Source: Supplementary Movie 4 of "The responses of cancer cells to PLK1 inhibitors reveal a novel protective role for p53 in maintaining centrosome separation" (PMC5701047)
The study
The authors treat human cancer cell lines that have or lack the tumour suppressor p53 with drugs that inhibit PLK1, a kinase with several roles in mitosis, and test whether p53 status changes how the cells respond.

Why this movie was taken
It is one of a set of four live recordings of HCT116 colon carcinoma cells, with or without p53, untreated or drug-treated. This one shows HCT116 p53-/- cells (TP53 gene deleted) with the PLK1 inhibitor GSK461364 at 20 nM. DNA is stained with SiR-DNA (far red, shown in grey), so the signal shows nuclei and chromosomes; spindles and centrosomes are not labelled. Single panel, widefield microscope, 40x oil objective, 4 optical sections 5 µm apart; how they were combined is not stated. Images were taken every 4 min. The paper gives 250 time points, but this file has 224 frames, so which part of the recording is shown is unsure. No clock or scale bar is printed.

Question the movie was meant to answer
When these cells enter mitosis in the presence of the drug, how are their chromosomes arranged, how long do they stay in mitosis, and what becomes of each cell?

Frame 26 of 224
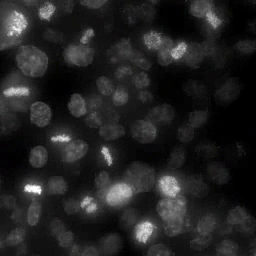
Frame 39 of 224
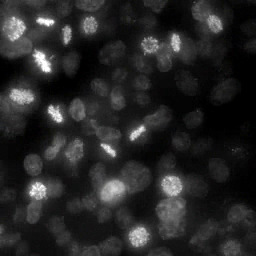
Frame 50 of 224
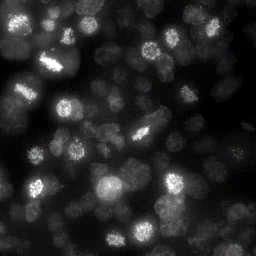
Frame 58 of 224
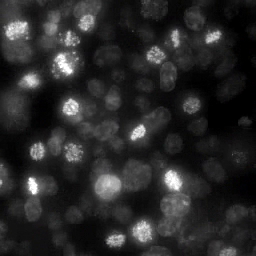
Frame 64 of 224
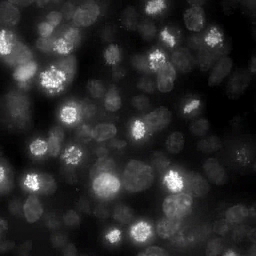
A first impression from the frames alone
A cell held in mitosis for about 7 h still separates its chromosomes into two similar sets. Seen: this cell is condensing by about frame 13-16, stays condensed in every sheet, becomes a small dense ball at 122, and shows two similar parallel masses at 126 that move apart and dim by 136. At 4 min per frame it spent about 7.3 h in mitosis. The largest cell began shedding chromatin only about 80-95 min after condensing (frames 30 to 50-53). Known: long metaphase arrest can cause sister chromatids to part early. Inference: susceptibility to scattering is not set by arrest time alone. This cell may carry less spindle pulling force, stronger cohesion or fewer stable attachments. A bright cell at the lower edge that entered at a similar time instead exits as one mass near frame 88, so cells with similar entry times and staining took opposite routes.

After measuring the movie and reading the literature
A seven-hour mitosis still splits its chromosomes in two
In one recording of p53-null cells given a PLK1 inhibitor, one cell stayed in mitosis for about 7.5 hours, drew its chromosomes into a dense ball and then slowly formed two roughly similar masses, whereas most other cells that left mitosis did so sooner and with mixed outcomes.

What cannot be tested comes first: the files show DNA only, so whether sisters truly separated, what the spindle did, and why this cell did not scatter are all untested.

What is seen is one cell. It condensed from one large nucleus at about frame 9 and was followed from frame 121 back to frame 15 without a jump above 3.2 pixels. At 4 min per frame it spent about 7.5 h in mitosis. It shrank by 37% in area to a saturated ball, became a bow-tie, and formed two masses whose spacing rose from 8 to 18 pixels in nine frames. They held about 40-45% and 55-60% of the signal: similar, not proven equal.

Three untreated p53-/- cells parted their sets within one or two frames. The focal cell was slower, but one treated p53+/+ cell was slow too, so slowness is not a mark of long arrest. The likeliest account is late exit with residual spindle function. Blocking PLK1 at anaphase is known to spare chromosome-to-pole movement and stop spindle elongation and furrowing. A collapsed mass parted without sister separation, or an end-on anaphase rotating into view, remain possible.

The reader's comparison needs correcting. The lower bright cell put out a tail and lobes before fading as one irregular mass. The largest cell did loosen its plate about 80-95 min after condensing. Two cells therefore differed in scattering. But the focal cell was mostly a round disc, and long biorientation is not shown. Variable scattering, promoted by pulling and opposed by cohesion, was published in 2011, and plate loss under PLK1 inhibition was tied to centromere damage in 2019.

I first thought that every exit began with collapse. A census that did not favour bright cells corrected this: 9 of 13 exits collapsed or rounded up, and four did not. Of the nine, four stayed as one mass, two parted unevenly and three formed two masses. Collapse did not follow arrest time: one cell collapsed after about 72 min, another split cleanly after roughly 2 h. Untreated p53-/- cells did not collapse (0 of 4 measured), but treated p53+/+ plates also rounded up (3 of 3 measured). The cause is unknown.

The source paper already holds the main facts: 22% of treated p53-/- cells divide, the median is 280 min, the range is wide, and outcomes are called heterogeneous. It does not describe this cell. The result is a real but mostly ordinary example.

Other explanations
1. Slippage in which a collapsed mass is cleaved or pushed apart without sister separation, about 22%. For: 6 of 9 collapsing exits gave one or uneven masses. Against: the focal masses are near-parallel and keep moving apart; PLK1 inhibition tends to block furrowing. Needed test: centromere counts; cannot be run.
2. Ordinary anaphase seen pole-on, then rotating into view, about 15%. For: the disc before exit could be an end-on plate, and rotation would explain slow apparent separation. Against: side-on plates D, F and the cell at 123 also shorten (24 to 17, 18 to 12, 17 to 13 px). Needed test: z-stack; cannot be run.
3. Apoptotic collapse and fragmentation, about 3%. For: saturated ball. Against: masses become dimmer and smoother, unlike the persistent bright fragments in the untreated p53+/+ movie.
4. Identity swap, repeated or spliced frames: rejected.

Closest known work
Nearest: PMC3149067 (opened): HeLa cells held in metaphase scatter at 44 to 360 min; pulling promotes and cohesion opposes scattering. Same: variable scattering and the causes the reader names. Differs: no PLK1 inhibitor; a long-arrested cell forming two similar masses was not found in the passages read.
PMC6599003 (opened): with BI2536 nearly 80% of RPE1 cells align and then lose the plate, seen with SiR-DNA, through centromere disintegration under spindle pulling. Same: plate then scattering. Differs: late division not found in the passages read.
PMC1853238 (opened): PLK1 inhibition at anaphase spares anaphase A and blocks anaphase B and cytokinesis. Differs: acute addition at anaphase.
PMC5701047 (source, opened): duration and fraction dividing, not this sequence.
Abstracts only: PMC3006339 (fate variation in arrest), PMC2680334 (PLK1 and furrowing), PMC8786303 (Ki-67 clustering), PMC11346515 (chromosome compaction).
Left as new: a single-cell example, and the frequent collapse of the chromosome mass just before exit in this one movie.

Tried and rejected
My first claim that all exits collapse (6 of 6) came from a brightness search that favours compact events. A census of track ends that does not rank by brightness gave 9 of 13, so the claim was narrowed.
Collapse as a result of long arrest: rejected, F about 18 frames with collapse, the cell at 42 about 29 frames without.
Arrest time against outcome: F 18 frames (two), E about 40 (one), C about 49 (one), D at least 56 (one), B about 82 (uneven), focal 112 (two); no trend.
Slow separation as special to the focal cell: weakened, g1 was also slow.
Cell replacement, duplicate or spliced frames: rejected.
Failed measurements: fixed-threshold track before frame 21 merged with a neighbour; two-Gaussian spacing failed for F and gave unequal segments for c1; added controls c5-c7 locked on neighbours and were not used. Intensity is unusable at 120-124 because of saturation. Daughter fate after 140 not followed because of overlap. Only 22 of 54 track ends were displayed for untreated p53-/-; exits at the image border and very dim cells were left out of the 13, and sorting the 13 was by eye.

